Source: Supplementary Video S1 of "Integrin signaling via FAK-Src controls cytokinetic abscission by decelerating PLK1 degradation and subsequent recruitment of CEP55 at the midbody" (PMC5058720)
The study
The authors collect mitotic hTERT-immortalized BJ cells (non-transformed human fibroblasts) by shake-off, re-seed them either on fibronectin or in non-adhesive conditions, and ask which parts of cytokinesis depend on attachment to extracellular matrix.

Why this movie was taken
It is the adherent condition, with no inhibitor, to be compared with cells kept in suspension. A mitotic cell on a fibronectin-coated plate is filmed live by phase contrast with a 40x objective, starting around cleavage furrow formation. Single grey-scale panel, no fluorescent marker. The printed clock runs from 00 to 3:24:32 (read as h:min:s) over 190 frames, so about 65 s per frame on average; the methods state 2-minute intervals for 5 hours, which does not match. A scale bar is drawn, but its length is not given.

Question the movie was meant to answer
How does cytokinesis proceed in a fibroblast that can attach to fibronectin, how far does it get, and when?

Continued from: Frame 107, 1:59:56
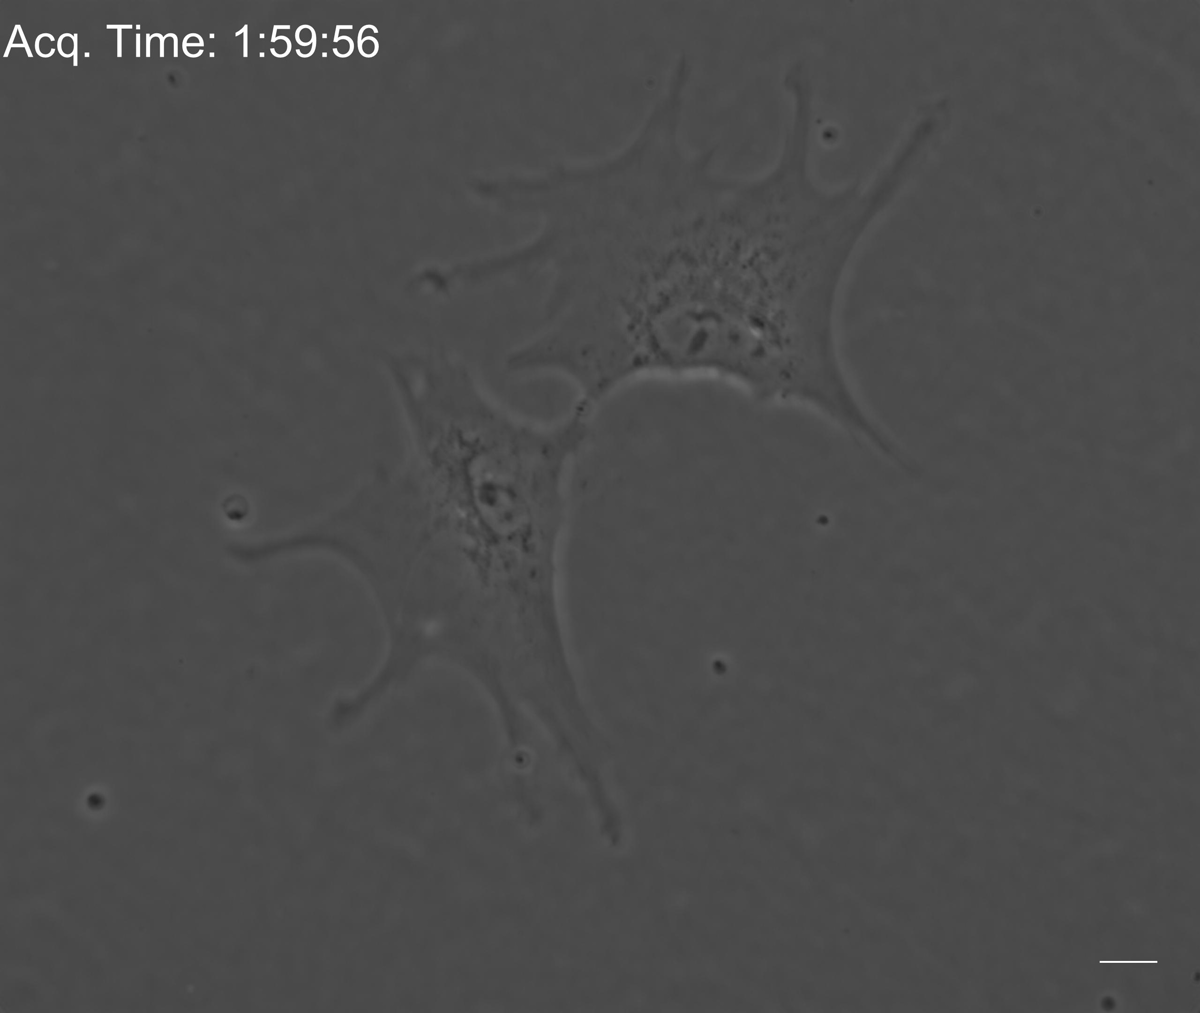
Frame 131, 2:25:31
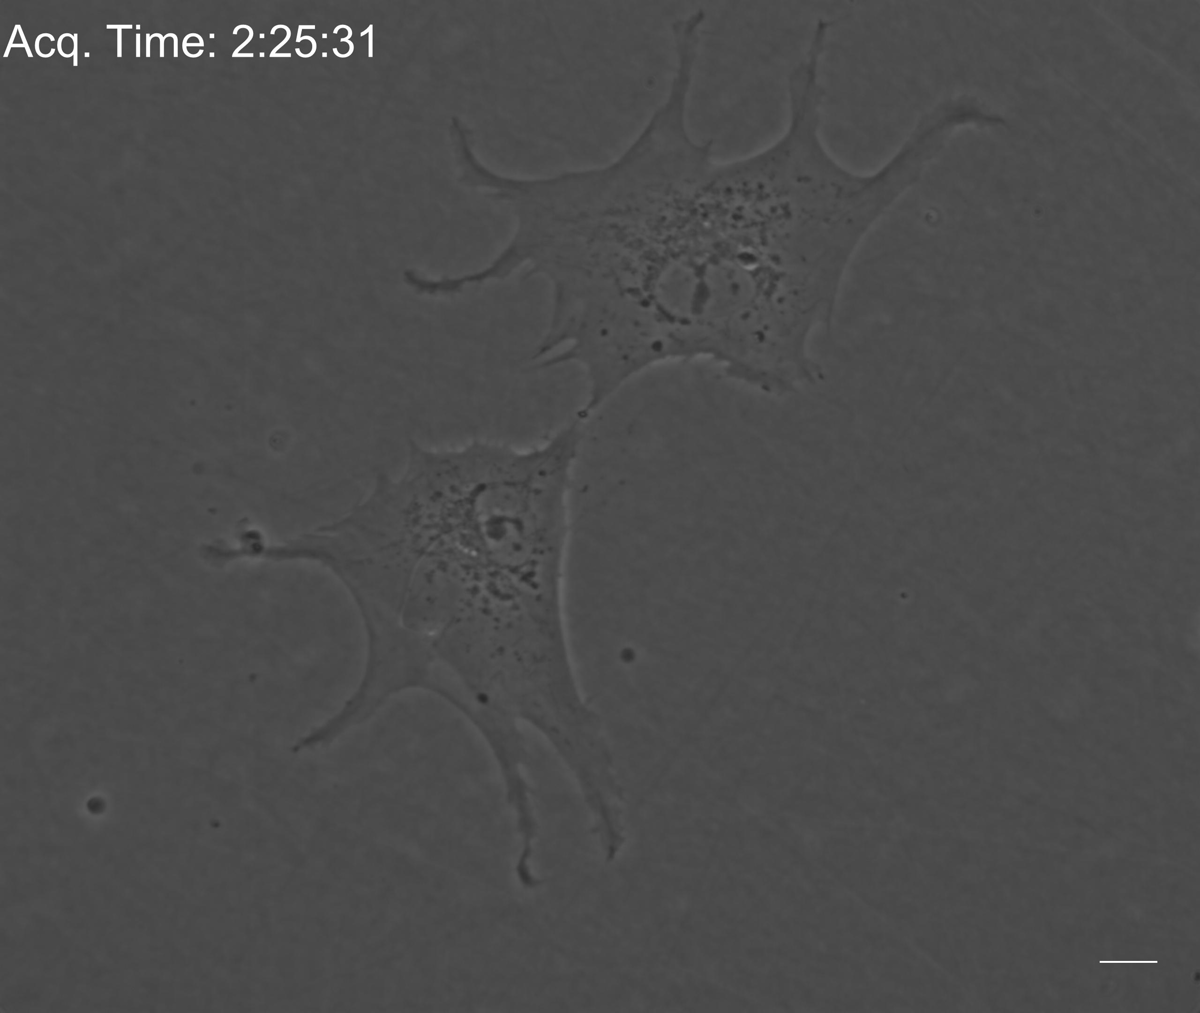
The daughters now pull against a single narrow bridge with a compact dark body in it, strengthening the midbody reading. The second daughter's taper thins to a strand that meets the body, and the first daughter's sister-facing corner narrows toward it, while the surrounding cleft widens. The nuclei separate by almost another scale bar, yet the body hardly moves, as expected if traction from both sides is roughly balanced. No gap or recoil is visible, so abscission has not been shown by 2:25:31; a cut without recoil could escape phase contrast.

Adhesion is also being redistributed. The first daughter withdraws its sister-side outer corner into a jagged margin, and the second pulls in its lower far corner by about two scale bars, mostly after 2:13:31. Meanwhile, several of the second daughter's upper arms and one of the first's lower prongs lengthen. Probably weaker adhesions release as the outer tips hold, moving each body away from its sister. Sharper focus helps reveal the nuclei and dark body, but the withdrawals are real.

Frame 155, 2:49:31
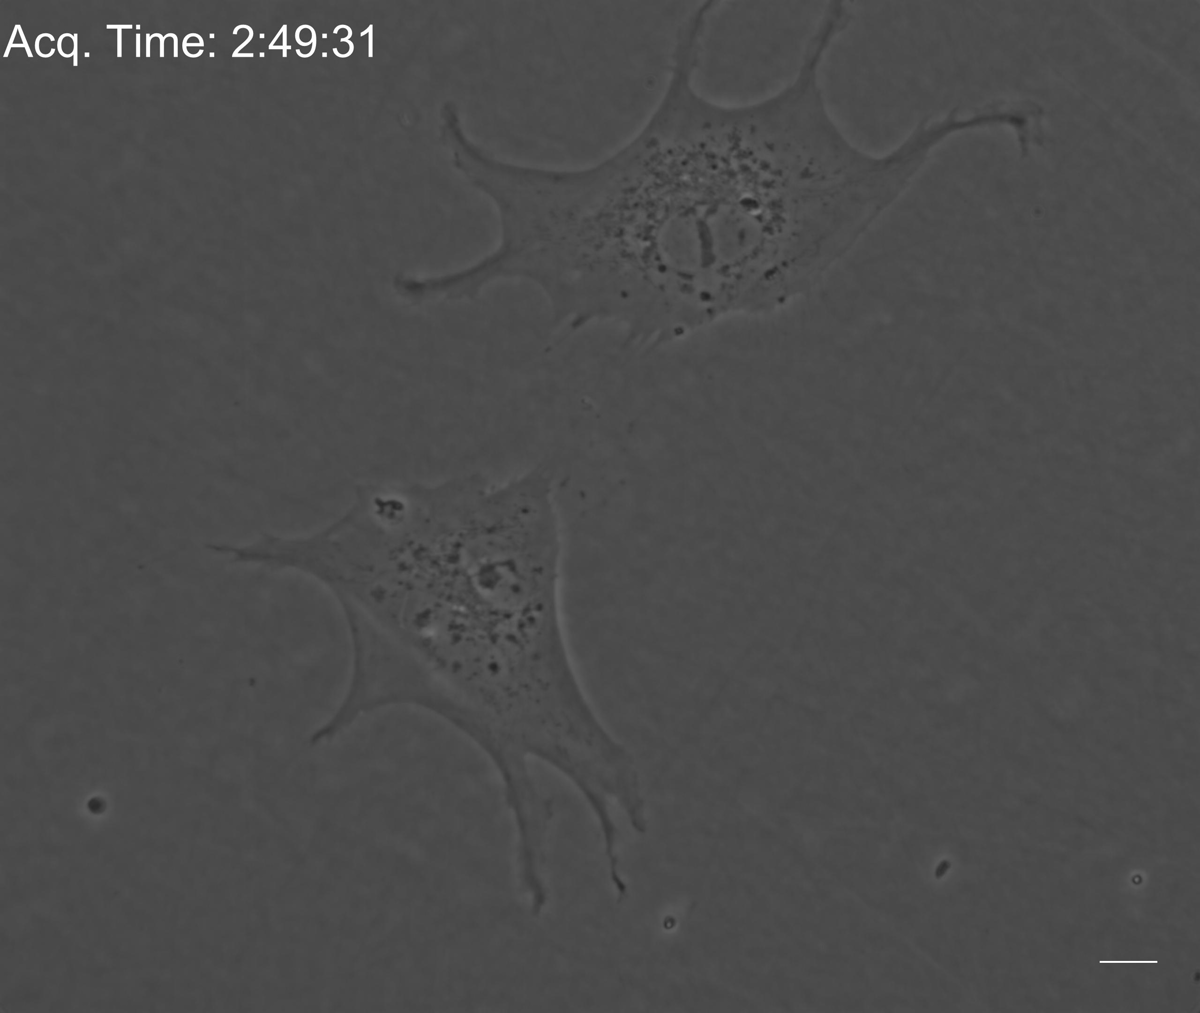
The daughters complete their physical separation. The first daughter's corner still reaches the dark body at 2:25:31. Over the next two minutes it draws out into a thin thread, and by 2:28:31 it has blunted and pulled back, leaving a faint trace that can no longer be followed across the gap after about 2:32. The body, almost still since about 2:19, begins to move off with the second daughter at about 2:28, as if a tether had been released. This is the first good evidence of abscission, roughly two and a half hours after clock 00. The body stays on the second daughter's tip and retracts with it by about two scale bars. That fits a midbody cut on the first daughter's side and inherited by its sister, although a vesicle in the tip would travel the same way.

The tip withdraws gradually, fastest around 2:40–2:45, without a snap, so ESCRT-III scission, perhaps already complete, and traction-driven rupture both remain possible. The nuclei separate by about one and a half scale bars, more than in the previous interval, as expected once a tether is lost. Both daughters extend outer arms while their sister-facing edges retreat; the second rounds its angular inner margin into a short trailing edge. Probably adhesions release there while outer ones hold and actomyosin pulls the bodies forward.

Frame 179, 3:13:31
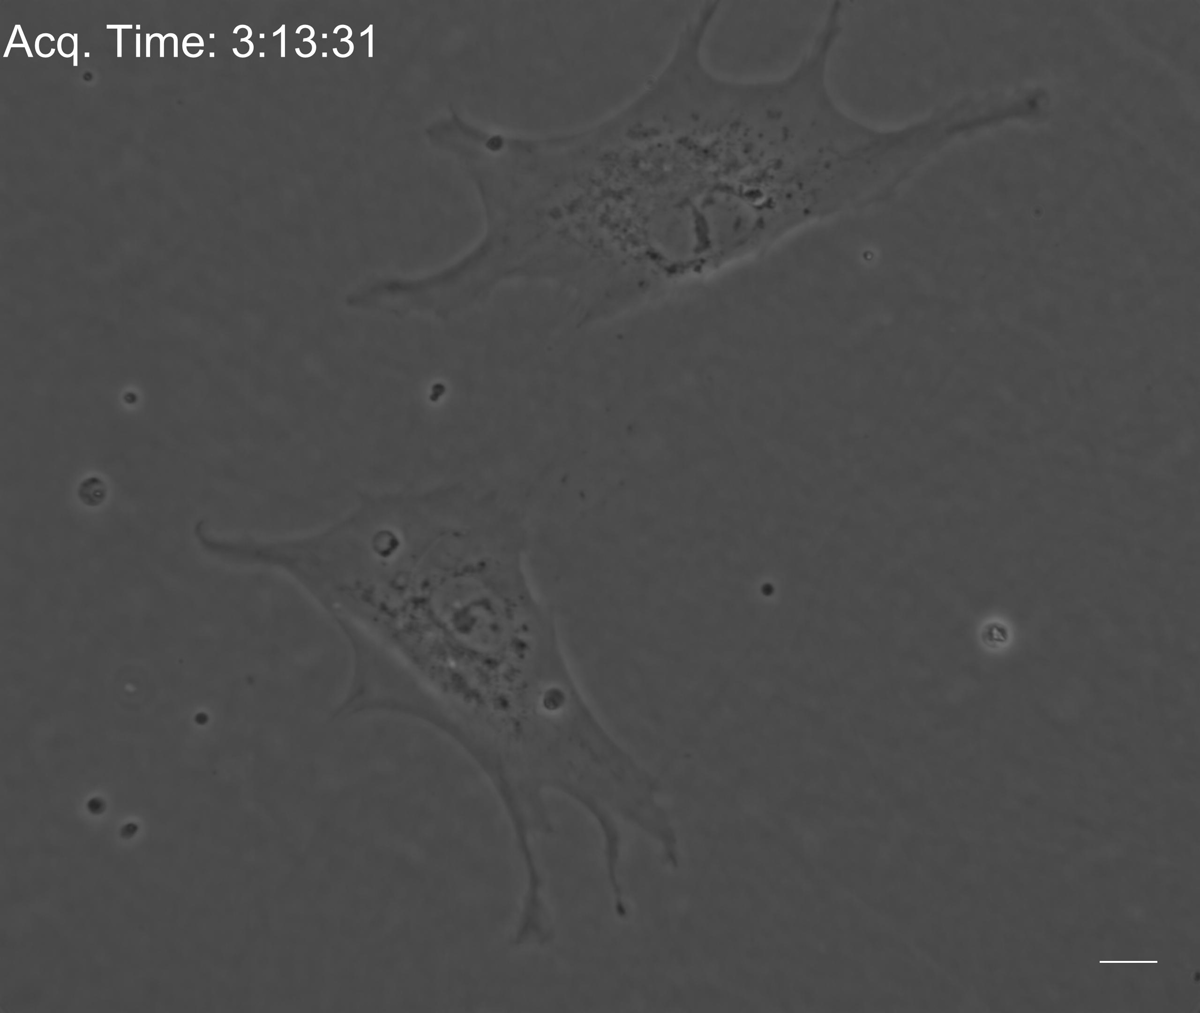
The daughters stay separate, with no rejoined bridge, so the break seen by about 2:32 holds and this is now post-division migration by two independent cells. The nuclei move apart by about another scale bar, more slowly than just after the break. Most of this comes from the first daughter, whose nucleus shifts away from its sister as two lower prongs lengthen and its inner flank draws in.

The second daughter's nucleus hardly moves. Instead, its jagged trailing margin withdraws by about one scale bar and, by roughly 3:01–3:05, becomes a smooth, phase-bright edge close to the nucleus. Probably rear adhesions release there and an actomyosin cable tightens the edge between the remaining anchors. Its arm along that side gains about one scale bar and the opposite arm broadens, so the cell elongates roughly across the old division axis rather than fleeing its sister.

The presumed midbody remnant travels inward by nearly a scale bar, leaving the extreme margin by about 2:53 and reaching the granules beside the nucleus by about 3:00. This fits a remnant retained on or in the second daughter, though phase contrast cannot say which. By 3:13:31 it is hard to tell from those granules, so its later fate, and ESCRT-III scission versus rupture, stay unresolved.

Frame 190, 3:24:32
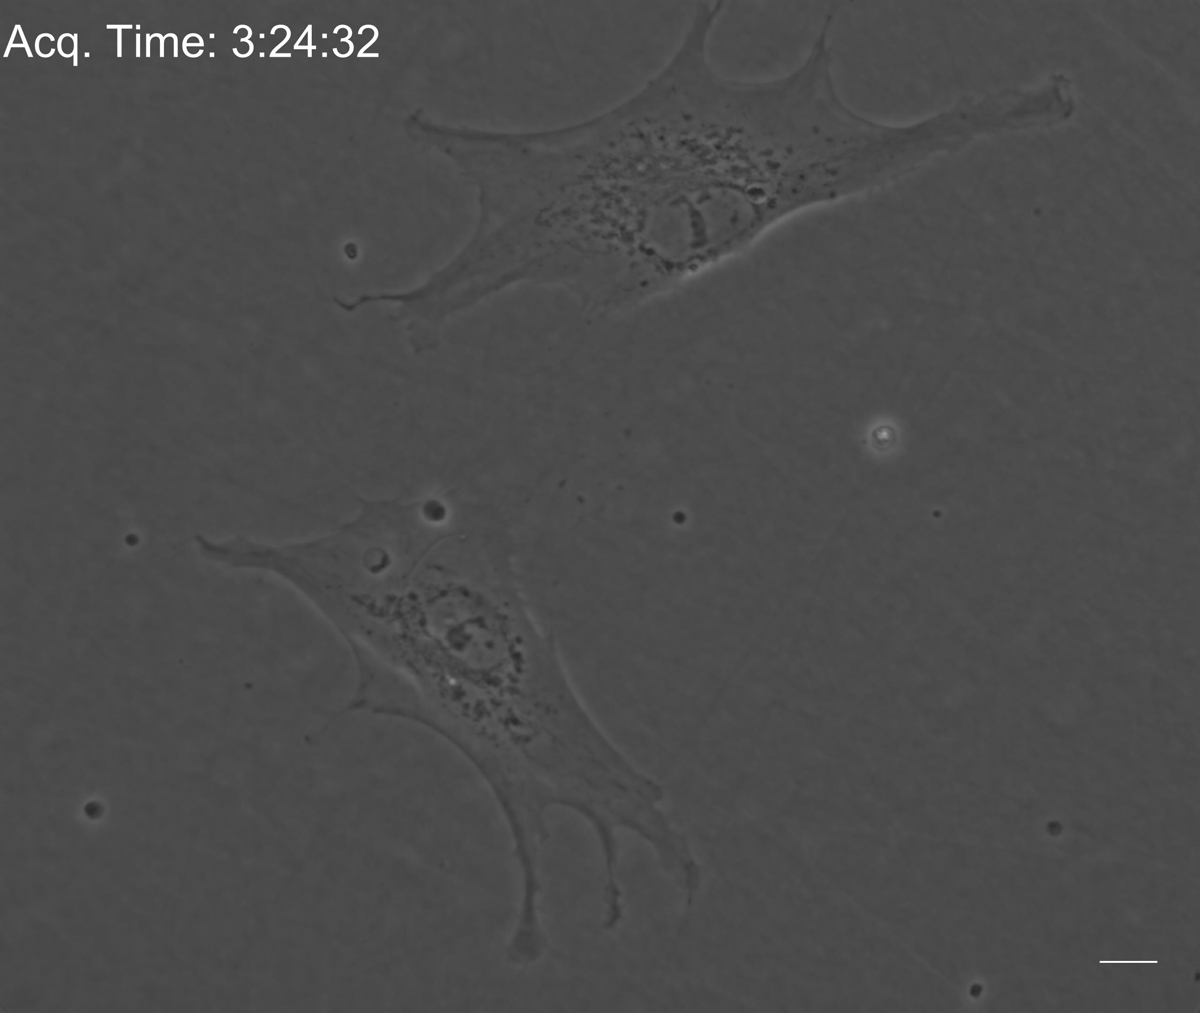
Cytokinesis is finished, and the daughters now behave as two independent, polarized interphase fibroblasts. No contact or bridge has re-formed in the roughly 50 minutes since the break. Their nuclei move about a third of a scale bar further apart in these 11 minutes; per minute this is only modestly slower than in the previous interval and about half the pace just after the break.

Adhesion turnover continues at the arms. The first daughter's outermost lower prong lengthens by over half a scale bar and its nucleus shifts that way, while its side corner pulls in and leaves a thin strand, probably a retraction fiber. The second daughter's long arm advances by about half a scale bar and broadens at its tip; the lower arm at its opposite end thins to a hooked filament, suggesting partial release. The bright edge beside its nucleus bows inward, consistent with actomyosin tension between anchors.

This attached cell therefore spread within minutes of furrowing and separated between about 2:28 and 2:32. That fits the 2–3 hours reported for adherent fibroblasts of this line (PMC5823655). Adhesion accompanied separation, but proving its necessity requires the suspension comparison, and scission versus rupture remains unresolved.

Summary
A dividing fibroblast pinches its cortex inward, probably with an actomyosin ring, then must cut the remaining bridge. On fibronectin, its daughters also re-attach, presumably through integrins, and spread by actin protrusion while contractility shapes their edges. At clock 00 two rounded daughters met at a narrow waist. A ruffle grew beside the waist from 01:00, and the smaller daughter flattened by about 08:00; the larger ruffled from 21:00 and flattened at about 28:00–33:00. Both were well spread by 47:56, after an unrecorded quarter of an hour, and nuclei with nucleoli became recognizable between then and 1:11:56. Each daughter then drew into arms between concave edges, fitting traction on adhesive tips. Their contact shrank to a neck at a dark, midbody-like body by 1:59:56 and to a strand by 2:25:31. The strand thinned to a thread and was lost between about 2:28 and 2:32, and the dark body retracted with the second daughter. Afterwards both elongated and moved apart, ever more slowly, and stayed separate through 3:24:32.

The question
The movie answers this mostly. The attached cell goes from a deep furrow to two separate daughters: joined at clock 00, spread but touching at 47:56, held at one point from 1:59:56, down to a thread at 2:26–2:28, apart by about 2:32, and still apart at 3:24:32. That is within the 2–3 hours reported for adherent BJ cells (PMC5823655). Timing starts after furrow ingression began, so time from anaphase is unknown. Phase contrast cannot show when cytoplasmic continuity ended; ESCRT-III scission may have preceded the gap, or traction may have torn the bridge, as happens in BJ cells re-plated after long suspension (PMC5823655). The companion suspended pair furrows but remains two round cells joined at the waist to 3:20:00, and in the companion FAK-inhibitor movie spread daughters stay linked by a long thin thread after 3 hours. So spreading and moving apart are not enough to cut the bridge promptly, and here it parted while still short. Together these favour adhesion signalling as well as traction, but with only one or two pairs per condition they do not prove it. The clock advances one minute per frame, with pauses after 33:00 and 2:00:56; the stated two-minute interval and five hours fit the inhibitor movie instead. Judged by cell size, the scale bar is probably 10 µm.

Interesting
First, the daughters spread about 20 minutes apart. They may have inherited unequal substrate contact or adhesion machinery, or one may simply have sat higher. The delay is certain, its cause unknown. Imaging paxillin by TIRF in many pairs, with side views, would test this.

Second, the dark body left with the second daughter and travelled from its margin to the granules beside its nucleus by about 3:00. This suggests one-sided cutting and midbody inheritance, moderately likely. Small specks left on the substrate near the old junction are not shed by the cut, since several already lay there by 56:56; they are more likely residue of earlier margin withdrawal or debris. Live MKLP1, tubulin and CHMP4B with a membrane marker would identify the body and separate scission from rupture.

Third, a dark bar crosses the second daughter's nucleus by about 2:33, with a pale lobe on either side, and persists to the end. It arises as a compact oval nucleolus, visible since 47:56, comes into line with a dark notch in the nuclear border. A nucleolus lying in a nuclear fold is therefore likelier than a new structure, but its identity is uncertain. Lamin, fibrillarin and DNA labels in confocal stacks would decide.

